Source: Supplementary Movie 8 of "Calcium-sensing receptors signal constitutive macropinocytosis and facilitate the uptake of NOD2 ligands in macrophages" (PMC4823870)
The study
The authors work mainly with primary human macrophages, grown from blood monocytes for 7 days with M-CSF. They study macropinocytosis, the actin-driven uptake of large volumes of extracellular fluid into vacuoles, comparing uptake by unstimulated cells with uptake induced by growth factor, and examine the signalling behind each.

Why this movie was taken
TIAM1 is a guanine nucleotide exchange factor that activates Rac1, a small GTPase that regulates actin. It has domains that can bind particular membrane lipids. Here a macrophage was transfected to overexpress TIAM1 fused to GFP. It was otherwise untreated and was kept in calcium-containing medium. Single greyscale panel: brightness shows TIAM1-GFP. Live spinning disc confocal imaging, one image every 30 s for 20.5 min (41 frames), played at 7 frames per second. No clock or scale bar is visible in the first and last frames, and no scale is given. No untransfected cell is described for comparison.

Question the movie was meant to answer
Where in the cell is TIAM1-GFP found, and what do the cell's shape and surface do over time when it is overexpressed?

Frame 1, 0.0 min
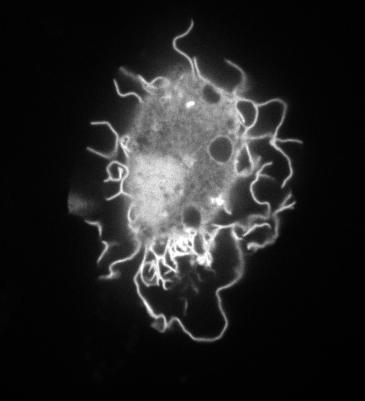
A human macrophage continually samples its surroundings by macropinocytosis: actin polymerising under the plasma membrane pushes out sheet-like ruffles, and some of these fold over, fuse and trap extracellular fluid in vacuoles. TIAM1 can drive the first step by loading Rac1 with GTP; in other cells, active Rac1 signals through the WAVE complex to Arp2/3, which builds branched actin (PMC8236918). TIAM1's lipid-binding domains could help concentrate it at particular membranes. This experiment asks where excess TIAM1-GFP goes and how the cell surface behaves with it.

The cell already has an extravagantly folded surface. TIAM1-GFP is strongly enriched along long, curving projections around most of the cell body. Inside, it forms a diffuse pool that is uneven: one large, sharply bounded zone toward the tangled end is about 1.4 times as bright as the rest, probably the nucleus or thick perinuclear cytoplasm, which no marker here distinguishes. A few small bright spots also lie inside. The projections are probably tall membrane sheets cut edge-on by the confocal plane, since they curve, branch and form loops, although thin tubes cannot be excluded. At one end, ruffles crowd into a tangle beside a huge loop enclosing extracellular space, which may be open above or below. Several round, TIAM1-poor vacuoles lie inside the cell, the largest with a thin TIAM1-GFP rim; they are plausibly macropinosomes, but their formation was not seen. Without an untransfected cell, the ruffling cannot yet be credited to TIAM1.

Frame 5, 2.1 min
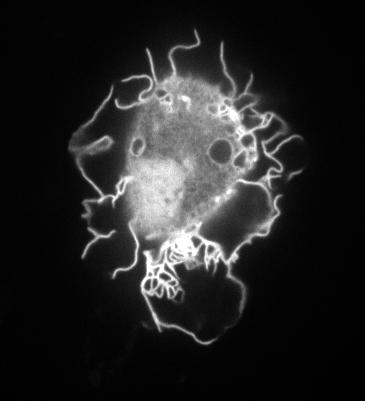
The macrophage rebuilds its surface within tens of seconds: TIAM1-GFP-rich folds lengthen, bend and change their connections all around the cell, while the body barely moves. Such speed fits ongoing actin assembly and disassembly, probably driven by Rac1, although neither is imaged. Along the flank beside the tangle, separate folds progressively join into one wall that bounds a broad pocket against the cell body. This looks like a cup being walled off, but it may be open above or below. Farther along the same flank, beside the largest vacuole, folds draw in and close into thick-rimmed chambers packed against the margin, so several cups are being shaped side by side.

On the opposite flank, a curled fold becomes a small ring by 0.5 min and then sits just inside the cell edge as an oval vacuole with a strong TIAM1-GFP rim, the best candidate so far for a newly formed macropinosome. The largest vacuole stays put with its fainter rim, so TIAM1 may leave as vacuoles age. The vacuole next to the tangle dwindles and disappears, through shrinkage, fusion or movement out of the plane.

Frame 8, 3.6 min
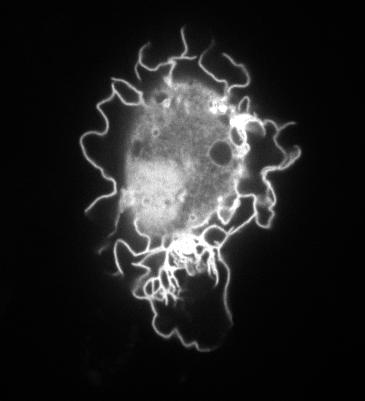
The macrophage partitions its broad flank pocket instead of simply sealing it as one large vacuole. A hazy, rounded fold rises from the cell edge into the pocket by 2.6 min, sharpens into a loop by 3.1 min, then shrinks and distorts as another loop forms beside the tangle. Meanwhile the outer wall draws inward. New ruffling and membrane retraction probably act together here, but no vacuole is clearly seen detaching, so uptake remains unproven. The hazy faces, with sharp TIAM1-GFP edges, strengthen the case that these folds are sheets. Beside the largest vacuole, the packed chambers cloud over and flatten into a dense TIAM1-GFP-rich band by 3.1 min, from which one slot-shaped chamber emerges by 3.6 min. Most of those cups have therefore collapsed or left the plane, with no new vacuole seen inside the margin.

On the opposite flank, the oval vacuole loses its strong rim over about a minute, while its lumen stays just as dark. That fits TIAM1 leaving a newly internalised macropinosome, perhaps as its membrane lipids change, although its blurred outline means it may also be leaving the focal plane. The largest vacuole keeps its faint rim, so any loss need not be complete.

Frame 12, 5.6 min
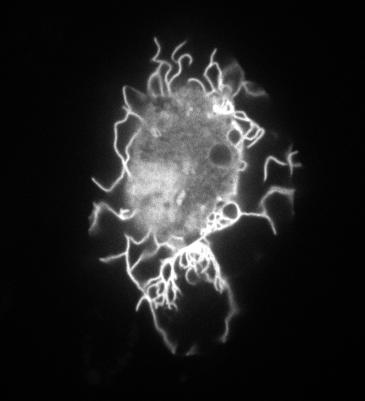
The macrophage collapses its partitioned flank pocket into a tight cluster of small chambers. The outer wall draws toward the body and straightens, as if under tension, while the space behind it narrows into a chain of compartments by 4.1 min and then a foam of TIAM1-GFP-rimmed rings. One ring rounds up at the cell edge by 4.6 min and is crisp at 5.6 min. Farther along this flank, beside the largest vacuole, a slot-shaped loop also becomes round. Rounding suggests that membrane is closing around fluid, probably through contraction and fusion of folds, but both rings remain at the surface, and neither closure nor internalisation is proven.

Elsewhere, folds keep remodelling. Some outer segments now appear disconnected from the body and the giant loop has gaps at its far end, as expected if continuous sheets leave the focal plane. The dim oval vacuole can no longer be distinguished, so its fate is unresolved.

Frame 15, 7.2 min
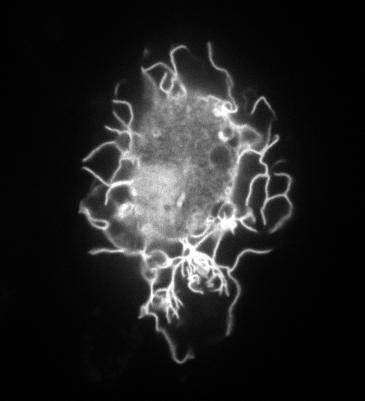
The macrophage consumes most of the foam of chambers while its large neighbouring ring persists. The small chambers dwindle between 6.1 and 6.7 min; by 7.2 min their outer wall has separated into strands and a dense, TIAM1-GFP-rich knot has gathered just outside the ring. The ring itself becomes dimmer and overlaps the cell edge, with a dark patch lacking a rim just inside it. The ring may be moving inward as folds bunch behind it, or partly leaving focus beside a separate vacuole; detachment is not shown. The ring beside the largest vacuole blurs, then appears with a bright TIAM1-GFP patch on one side, also possibly just inside the cell.

Away from these sites, folds enclose space without committing to uptake. On the same flank, an outer loop looks closed at 6.1 and 6.7 min, then opens. The giant loop's far end still gapes, although one of its walls hooks partly across the gap by 7.2 min. Folds that seemed detached become joined to the body, supporting continuous sheets crossing the plane. On the opposite flank, a broad hazy veil spreads outward by 7.2 min, probably a sheet seen partly face-on.

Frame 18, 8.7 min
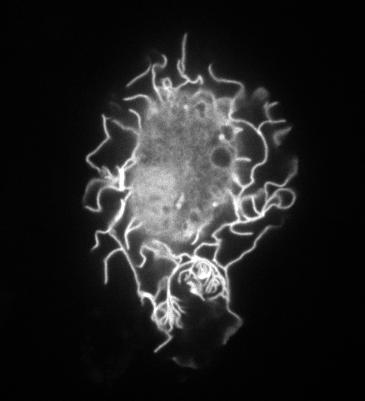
The macrophage now shows a vacuole inside its edge where its cups had crowded, but does not keep it in view. At 7.7 min the dense knot has spread into a thick TIAM1-GFP-rich band, and by 8.2 min it has opened into a curved fold. Just inside the band lies a dark oval vacuole without a strong TIAM1-GFP rim. It occupies the place of the dark patch already beside the large ring at 7.2 min, so it may be a separate vacuole rather than the ring moved inward, and the ring's own fate is unresolved. By 8.7 min the oval is gone and the cell edge there is indented, so it may have reopened to the outside, shrunk or left the plane. The ring beside the largest vacuole sharpens, then becomes smaller and distorted, keeping a bright TIAM1-GFP spot. The largest vacuole is joined by a second dim lumen at 8.2 min and is single again by 8.7 min, which could be fusion or a vacuole passing through the plane.

On the opposite flank, the hazy veil gives way to a sharp wall that extends to the ruffles by the giant loop and bounds a new pocket. The body margin draws back from the tangle, leaving it beneath a smooth arch tethered by folds, so the ruffle network can hold its form while the adjoining edge retracts.

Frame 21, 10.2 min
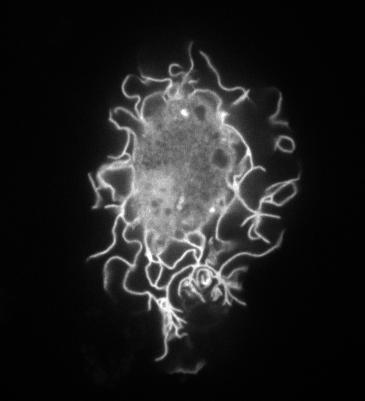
The macrophage dismantles large enclosures while folding new ones, again without a clear internalisation. The giant loop's wall on the largest-vacuole side loses its outer stretch by 9.7 min, then splays into a tuft of short TIAM1-GFP-rich folds, so the sheet has probably retracted or left the plane. Beside the tangle, paired folds bridge body and arch at 9.7 min. By 10.2 min a wedge of cytoplasm pushes between folds and a chain of closed compartments lies along it, which suggests local protrusion reversing the earlier retraction.

Next to the largest vacuole, the outer wall draws close to the body and its pocket narrows; the small ring there is no longer distinguishable, so its uptake stays unproven. The opposite flank's straight wall buckles and subdivides, and a thick-walled cup now abuts the body. A ring also forms from open hooks well outside the cell: in-plane closure alone is therefore not evidence of uptake.

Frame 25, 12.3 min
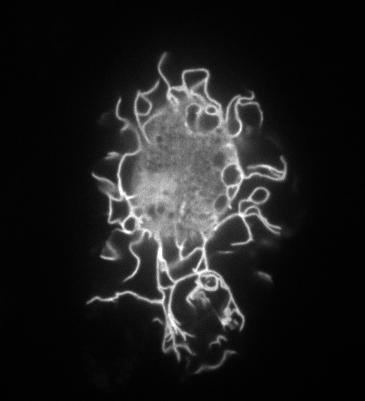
The macrophage now gives its clearest sign of uptake so far. On the largest-vacuole flank, a narrow oval lined by TIAM1-GFP appears at the body edge by 10.8 min, rounds up by 11.3 min, then sits inside the margin with a fading rim, and by 12.3 min it is a dim oval in the cytoplasm. This repeats the rim loss seen on the opposite flank, here with a sharp outline until late. It fits closure followed by TIAM1 release within about a minute, probably as membrane lipids or Rac1 signalling change, though sealing above and below is unseen. Just beside it, the narrowed pocket rounds into a strongly rimmed ring next to the largest vacuole, while a smaller chamber stays at the edge.

At the end away from the tangle, a large compartment appears by 11.3 min, then gains a septum and a small ring, suggesting folds curling into a cup still being partitioned. Beside the tangle, the cytoplasmic wedge retracts and its chambers open or disappear, leaving folds strung to the arch, so that protrusion was transient.

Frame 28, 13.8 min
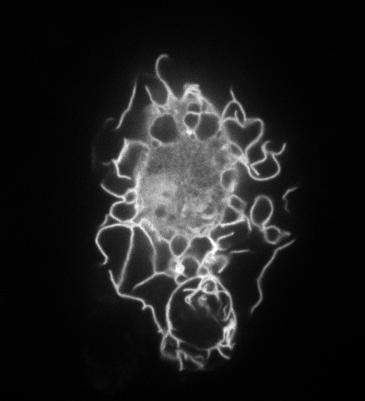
The macrophage now encloses space on several scales at once. At the end away from the tangle, the septated cup resolves into adjoining strongly rimmed chambers while the loop beyond it collapses into a small knob, as if its membrane were being drawn in. Beside it, a shaded area behind a fold becomes a large round vacuole within the margin by 13.3 min and stays there at 13.8 min. This is a strong macropinosome candidate, although closure above and below is unseen.

The giant loop, gaping at 12.3 min, gains a wavy far wall, then becomes a smooth, complete circle at 13.8 min. Fold joining and tension probably close it in this plane, but it remains outside the body. The old tangle beneath its arch has dwindled to a small ring and faint wisps, so that long-lived cluster of ruffles has largely been dismantled. Between the loop and the body, strung folds first converge, then abruptly form rounded chambers around a TIAM1-GFP-rich knot.

On the largest-vacuole flank, the strong ring dims except for an outward-facing patch, again suggesting uneven TIAM1 loss. The recent dim oval and the largest vacuole are no longer distinguishable, so their fates are unresolved.

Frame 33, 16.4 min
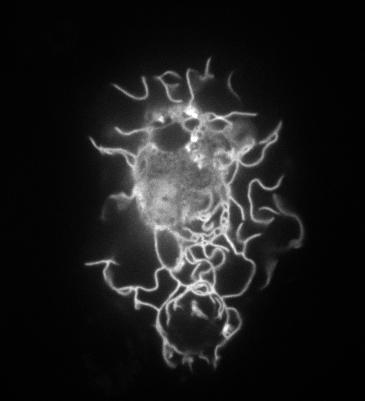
The macrophage produces another strong uptake candidate, on the flank opposite the largest vacuole's former site. A pocket there narrows by 14.3 min and becomes an oval with a bright TIAM1-GFP patch by 14.9 min. From 15.4 min the oval lies within the margin, its rim dims and it shrinks, ending as a faint slender oval. This fits sealing, TIAM1 release and perhaps fluid loss, though a drift in focus could contribute. Most neighbouring chambers open into loose folds.

The giant loop does not stay closed: its far wall breaks by 14.3 min, and only hazy or ragged pieces have rejoined by 16.4 min. Even the largest enclosure is therefore reversible in this plane. Facing it, a fresh crowd of short hooked folds builds up over the body edge, from TIAM1-GFP-rich streaks at 13.8 min to a dense new tangle. Nearby, the knotted chambers unravel, and a lobe of cytoplasm advances at 14.3 min, then withdraws, leaving a pocket that rounds into an oval still outside the body.

At the far end, the large vacuole flattens but persists. Its neighbouring chamber gives way abruptly between 15.4 and 15.9 min to hazy membrane studded with TIAM1-GFP-rich spots, probably collapse or overlying ruffles. Beyond the largest-vacuole flank, a free ring shrinks into a knot and opens out.

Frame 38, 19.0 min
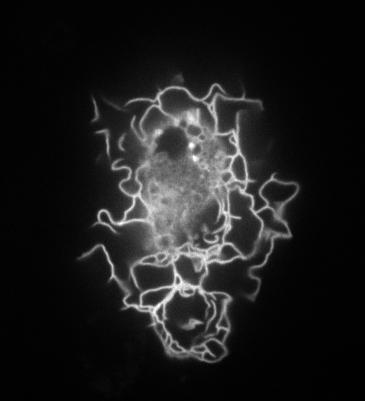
The macrophage now gives its best-resolved uptake sequence, turning the oval pocket outside the body, near the giant loop, into an apparent macropinosome. The oval shortens and rounds as folds reorganise around it. By 17.9 min it is tucked into the cell edge; its TIAM1-GFP rim dims by 18.4 min, and by 19.0 min a much smaller, faint ring lies within the margin. This fits sealing, TIAM1 release and fluid loss, though sealing above and below is unseen and focal drift could exaggerate the shrinkage. On the flank that held the largest vacuole, a strongly rimmed ring at 16.9 min behaves similarly: its rim is dim by 18.4 min and it cannot be distinguished at 19.0 min.

Behind the first oval, folds join into a flattened chain of chambers across the end of the body. The giant loop, still gapped at 17.4 min, regains a continuous far wall by 17.9 min, which becomes double and partitioned, probably as adjoining sheets fuse. The new tangle thins to a few hooks as the body edge behind it withdraws, opening a TIAM1-poor space.

At the far end, the large vacuole persists, indented on one side, beside small, dim-rimmed vacuoles and TIAM1-GFP-rich spots. Beyond it, separate folds connect into an arch enclosing new pockets, so ruffling continues alongside uptake.

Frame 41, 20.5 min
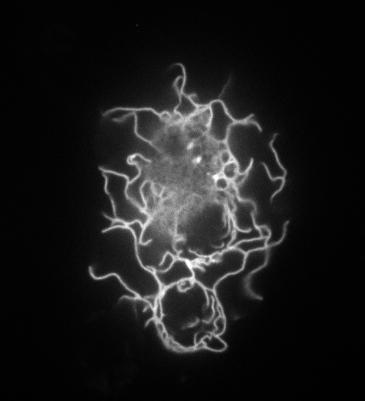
The macrophage gathers TIAM1-GFP around a new cluster of cups on the flank that held the largest vacuole, while dismantling enclosures elsewhere. Small chambers there rearrange into a crisp ring by 20.0 min, then two strongly rimmed round compartments by 20.5 min, with a bright TIAM1-GFP patch between them. They may be closing macropinosomes, but the recording ends before any rim loss. Just beyond, a closed loop opens into strands.

Toward the giant loop, the TIAM1-poor space left by the withdrawing body edge widens into a broad hollow bounded outwardly by folds, so the body retracts while its ruffles stay in place. A lobe of cytoplasm beside it advances at 19.5 min, then withdraws; the recent macropinosome's faint ring can no longer be distinguished. The flattened chambers collapse into a dense band tethered to the still-enclosed giant loop, probably by fold retraction. At the far end, the arch draws in and the large vacuole blurs, perhaps shrinking or leaving focus.

Throughout, TIAM1-GFP marks remodelling surface folds most strongly and fades from several apparent macropinosomes. Vigorous ruffling accompanies overexpression, but causation needs a control cell.

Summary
TIAM1 can load Rac1 with GTP, which in other cells drives branched actin assembly (PMC8236918); ruffling sheets may then close around fluid as macropinosomes. This macrophage began with long TIAM1-GFP-rich folds, probably sheets cut edge-on, and a few TIAM1-poor vacuoles (0.0 min). It rebuilt its folds within tens of seconds throughout, and many enclosures reopened or collapsed. A flank pocket narrowed into a foam of chambers by 5.6 min, then was mostly consumed by 7.2 min. Apparent uptake followed a repeated pattern: a rimmed pocket rounded, moved inside the margin and lost its TIAM1-GFP rim, most clearly at 0.5–3.1, 10.8–12.3, 14.9–16.4 and 17.9–19.0 min. Larger compartments also formed near the far end by 13.8 min. The giant loop outside the body closed in-plane at 13.8 min, broke open by 14.3 min and was enclosed again from 17.9 min, with a partitioned wall. The original tangle dwindled by 13.8 min and another formed at the body edge by 16.4 min. At 20.5 min new rimmed compartments clustered at the flank. Actin, Rac1 and fluid entry were not imaged.

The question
Partly answered. Localisation is clear: TIAM1-GFP is strongest along surface folds and around pockets and some vacuoles. A weaker diffuse pool fills the body, with one zone about one and a half times as bright as the rest, possibly nuclear or perinuclear, and a few bright internal spots (0.0, 10.2, 13.8 and 20.5 min). The cell's behaviour is also clear: its folded surface continually extends, joins, encloses space and retracts, while the body creeps slowly toward the giant loop (some of this may be stage drift) and its margin draws back late. Uptake is supported by vacuoles appearing inside the margin and losing their rims, but one plane cannot prove sealing. The movie cannot show that TIAM1 overexpression causes ruffling or increases uptake, because no GFP-only cell is compared. Resting macrophages without added TIAM1 in the study's other movies also ruffle continually; their folds look shorter and more clustered, but only a few cells are shown.

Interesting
1. TIAM1-GFP repeatedly fades from apparent macropinosomes within about a minute. Changing membrane lipids might release it: in other macrophages PIP3 and active Rac1 rise only transiently in closing cups (PMC4310286). I am moderately confident of the fading, since the whole signal fell only about a quarter in 20 min, but not of its cause: focus may contribute, and the largest early vacuole kept a faint rim. Image volumes with lipid sensors, an active-Rac1 reporter and fluid dextran.

2. Enclosures commonly reopen; even the giant loop closes and breaks within half a minute. Fold closure may be separable from commitment to uptake. In another macrophage line, sustained Rac1 activation stalls cups before they become macropinosomes (PMC8203412), so excess TIAM1 might favour unfinished cups; that is a guess here. I am confident about reversibility in this plane, less so about true closure. Add a membrane-impermeant dye, then wash it out, while imaging in three dimensions.

3. The body cross-section becomes smaller by 20.5 min, by roughly 10–30% depending on where its edge is drawn, while folds remain extensive. Membrane and cytoplasm may be redistributed into sheets, or the cell may have changed height or focus. My confidence is low. Measure volume and surface area in three dimensions, including GFP-only controls and cells expressing exchange-dead TIAM1.

